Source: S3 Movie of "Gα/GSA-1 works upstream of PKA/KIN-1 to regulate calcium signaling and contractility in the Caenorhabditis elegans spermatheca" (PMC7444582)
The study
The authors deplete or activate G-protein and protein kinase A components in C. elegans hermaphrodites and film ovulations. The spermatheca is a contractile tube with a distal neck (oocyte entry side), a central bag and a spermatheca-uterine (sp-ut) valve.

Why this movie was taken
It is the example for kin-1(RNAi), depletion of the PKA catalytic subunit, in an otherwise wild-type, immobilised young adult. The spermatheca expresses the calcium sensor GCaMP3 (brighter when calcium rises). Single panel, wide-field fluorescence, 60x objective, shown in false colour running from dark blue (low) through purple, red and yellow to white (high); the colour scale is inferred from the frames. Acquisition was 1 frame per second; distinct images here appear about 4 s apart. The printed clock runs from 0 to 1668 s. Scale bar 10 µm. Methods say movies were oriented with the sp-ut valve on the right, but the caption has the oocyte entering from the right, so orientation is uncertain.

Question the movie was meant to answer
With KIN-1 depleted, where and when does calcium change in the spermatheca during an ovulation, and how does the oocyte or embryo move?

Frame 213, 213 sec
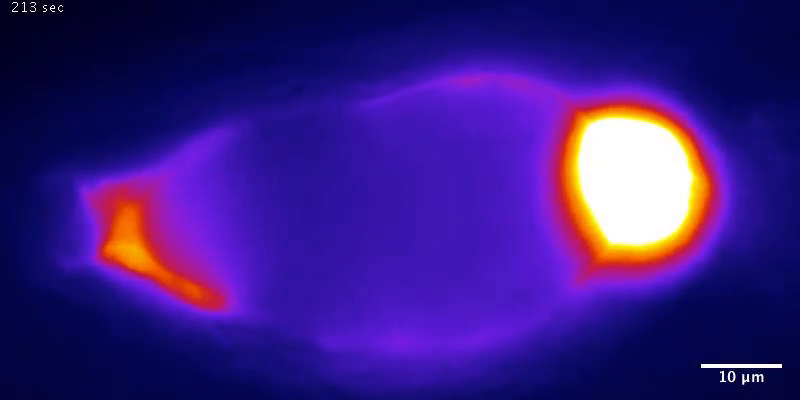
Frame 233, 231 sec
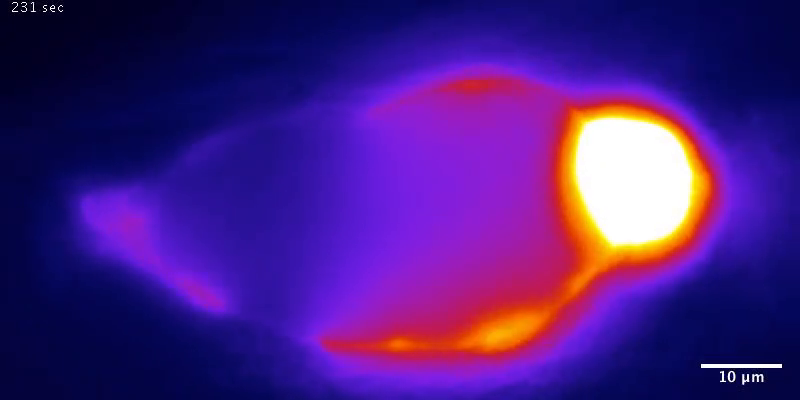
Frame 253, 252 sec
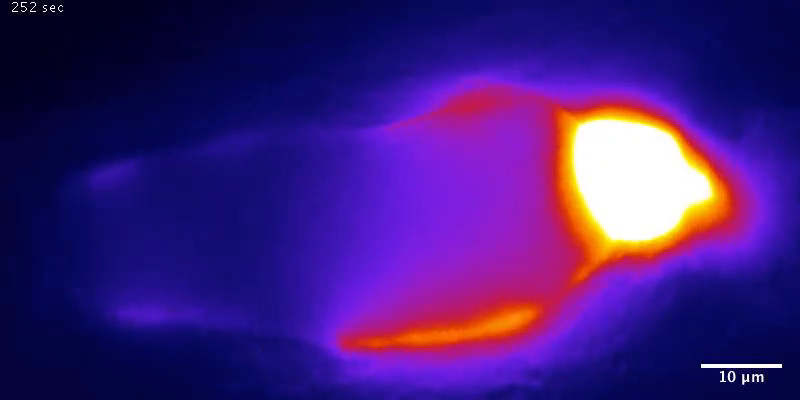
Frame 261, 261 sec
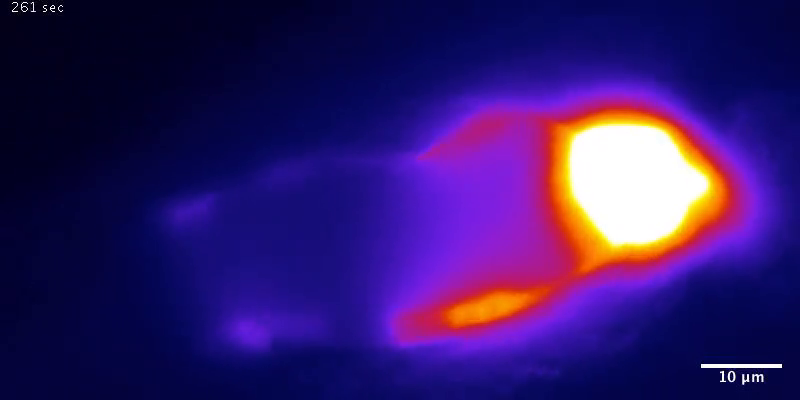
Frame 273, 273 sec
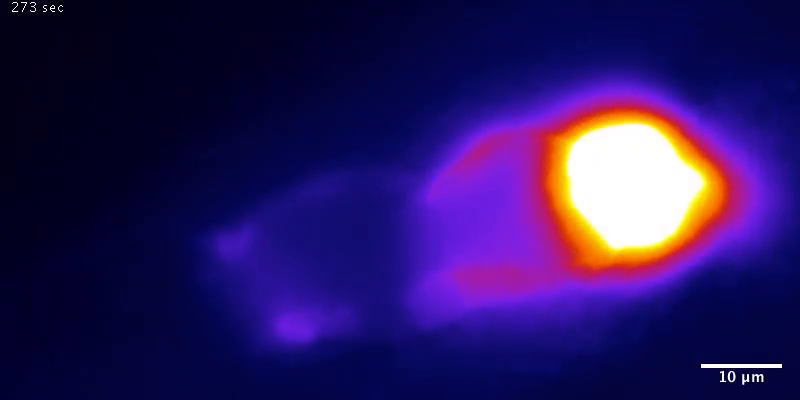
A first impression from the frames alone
The distal seal opens suddenly, after its calcium has fallen and while the valve-side bag is active. The distal knot keeps narrowing while its GCaMP3 is already falling (about 213-237 s). It then parts within a few seconds (about 246-252 s) to a gap of roughly 17 µm. Relaxation alone would be expected to widen it gradually. A fast opening after a long taper looks more like a tension threshold being exceeded. Distal tension would be waning while the valve-side bag, active since about 219 s, raises pressure on the oocyte behind a closed exit. The failure would then lie in the order of events: the pressure peak comes after the distal hold has decayed. Sheath dilation of the neck could produce the same opening. The fall, the opening and their order are seen; pressure and tension are inferred.

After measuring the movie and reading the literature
Egg's entrance slackens, then the egg backs out
In one worm depleted of a PKA subunit, calcium at the entry side of the egg-fertilising chamber faded as calcium rose at the closed exit side, and about 25 seconds later the entry widened over roughly 9 seconds and the egg slipped back out, but a later episode in the same worm with similar calcium did not expel the egg.

One test came out against the simple reading. After the egg re-enters, the valve-side bag is again very bright (468-480, frames 1372-1588) and the distal end dim (36-66), yet the egg is still inside at 1669. Low distal with high proximal calcium was followed by reflux in 1 of 2 episodes. Bag signal was one-sided in the second, but the rule is not sufficient. Tests that would settle the cause, with sheath, egg and myosin markers and a second kin-1 movie, cannot be run.

The observation itself stands for 1 of 1 reflux events, in one animal. Distal signal falls from 435 at frame 199 to 218 at 226 and 79 at 241, while the lower bag wall climbs from 104 at 214 to 368 at 232. The neck tightens to 11.8 µm at 241, then parts: 10.8 µm at 250, 20.2 µm at 256. Frames are distinct, and the two signals move oppositely in the same frames.

Widening begins by 244, so the opening is a ramp of about 9 s, sampled every 3 s. Its speed does not reveal a burst. At re-entry the same neck reaches at least 24 µm one sample after visible parting with bag signal flat, and in wild type the exit valve goes from shut to widely parted between frames 306 and 312.

For squeezing: the bag narrows slightly before the gap at the one reliable column, and the valve edge moves out by about 2 µm as the egg's cap enters the neck. At re-entry the lip is drawn into a spike and the valve edge moves inward instead. Against: bag calcium was falling, 368 to 326, in the 15 s before the gap, and the outward valve edge could be whole-organ stretch. I keep proximal squeeze as the likelier driver of this event (0.6), with sheath pull a real rival. Pressure, tension and the role of kin-1 in the timing are untested.

The authors already link proximal calcium to return of the egg and propose excess proximal contractility. Their S4 Fig C plots this ovulation, and the order can be read there though the text does not state it; two of four refluxing kymograms show it. S3 and S2 Figs give whole-organ traces only. The inx-12 study reported that proximal calcium drives eggs ovary-ward and distal calcium valve-ward.

What remains is one timed example: distal calcium fades about 25 s before the neck opens, in kin-1(RNAi). It is a modest extension of a known kind, at most a contributing condition.

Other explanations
1. Sheath or oviduct pulls the neck open, bag squeeze secondary. For: this is the normal way in; sheath is unlabelled; the failed second episode weakens calcium balance as the sole cause; the outward valve edge could reflect stretch of the whole organ. Against: at re-entry (1 event) the lower lip is drawn into an outward spike (y 359 at 1231, 377 at 1237, 394 at 1249) while the valve halo edge moves inward (691 to 682); at reflux the lips look rounded with no spike (by eye) and the valve edge moves outward. 0.25 as main cause.
2. Tension threshold exceeded (reader's reading). Speed does not discriminate: re-entry reaches 23.9 µm one sample after visible parting, with bag signal flat, and the wild-type exit valve goes from shut at frame 306 to widely parted at 312. The ramp from 244 partly meets the reader's own refutation. 0.12.
3. Passive elastic recoil after relaxation. High bag calcium and slight narrowing speak against it, not decisively. 0.12.
4. Imaging artefact. Opposite changes in the same frames and a geometric gap argue against it; thinning or defocus may exaggerate the distal drop. 0.03.

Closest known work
PMC7444582 (source, opened): same movie, reflux and link to proximal calcium; does not describe the preceding distal calcium fall or the neck-opening time course.
PMC3650001 (opened; nearest other paper): inx-12(RNAi), n=4; eggs change direction and return to the ovary; proximal calcium 'propels the oocyte towards the ovary', distal calcium pushes it valve-ward, and a bright proximal plus valve pulse pushes it into the ovary. Same principle, other gene; no timing of neck opening against distal decay in the passages read.
PMC7340503 (pezo-1, opened): eggs pinched by the distal valve or sliding back to the oviduct; no comparable distal decay in the passages read.
PMC12645292 (goa-1, opened): no match for reflux or distal-neck terms.
PMC11518831 (laser severing of spermathecal actin): abstract only.
LEFT AS NEW: one timed example, in kin-1(RNAi), of distal calcium decay about 25 s before neck opening.

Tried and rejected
Standard Fire table inversion left median residuals of 5-16 grey levels; replaced by a red-plus-green proxy. Automatic lip detection fails before parting (247, 1240-1249; values are within one knot); lower lip leaves the frame after 1252, so re-entry gaps are lower bounds. Bag edges jump at x=260, 330, 520; only x=460 kept. First entry too dim. Opening speed as evidence of rupture: rejected. 'Low distal plus high proximal calcium is enough for reflux': rejected by the second episode. Wild-type distal signal before and at valve opening ranges 340-402 (frames 280-316) rather than only 398-402 as I first wrote, and proximal signal is similar (312-374), so wild type shows distal hold but not distal dominance.

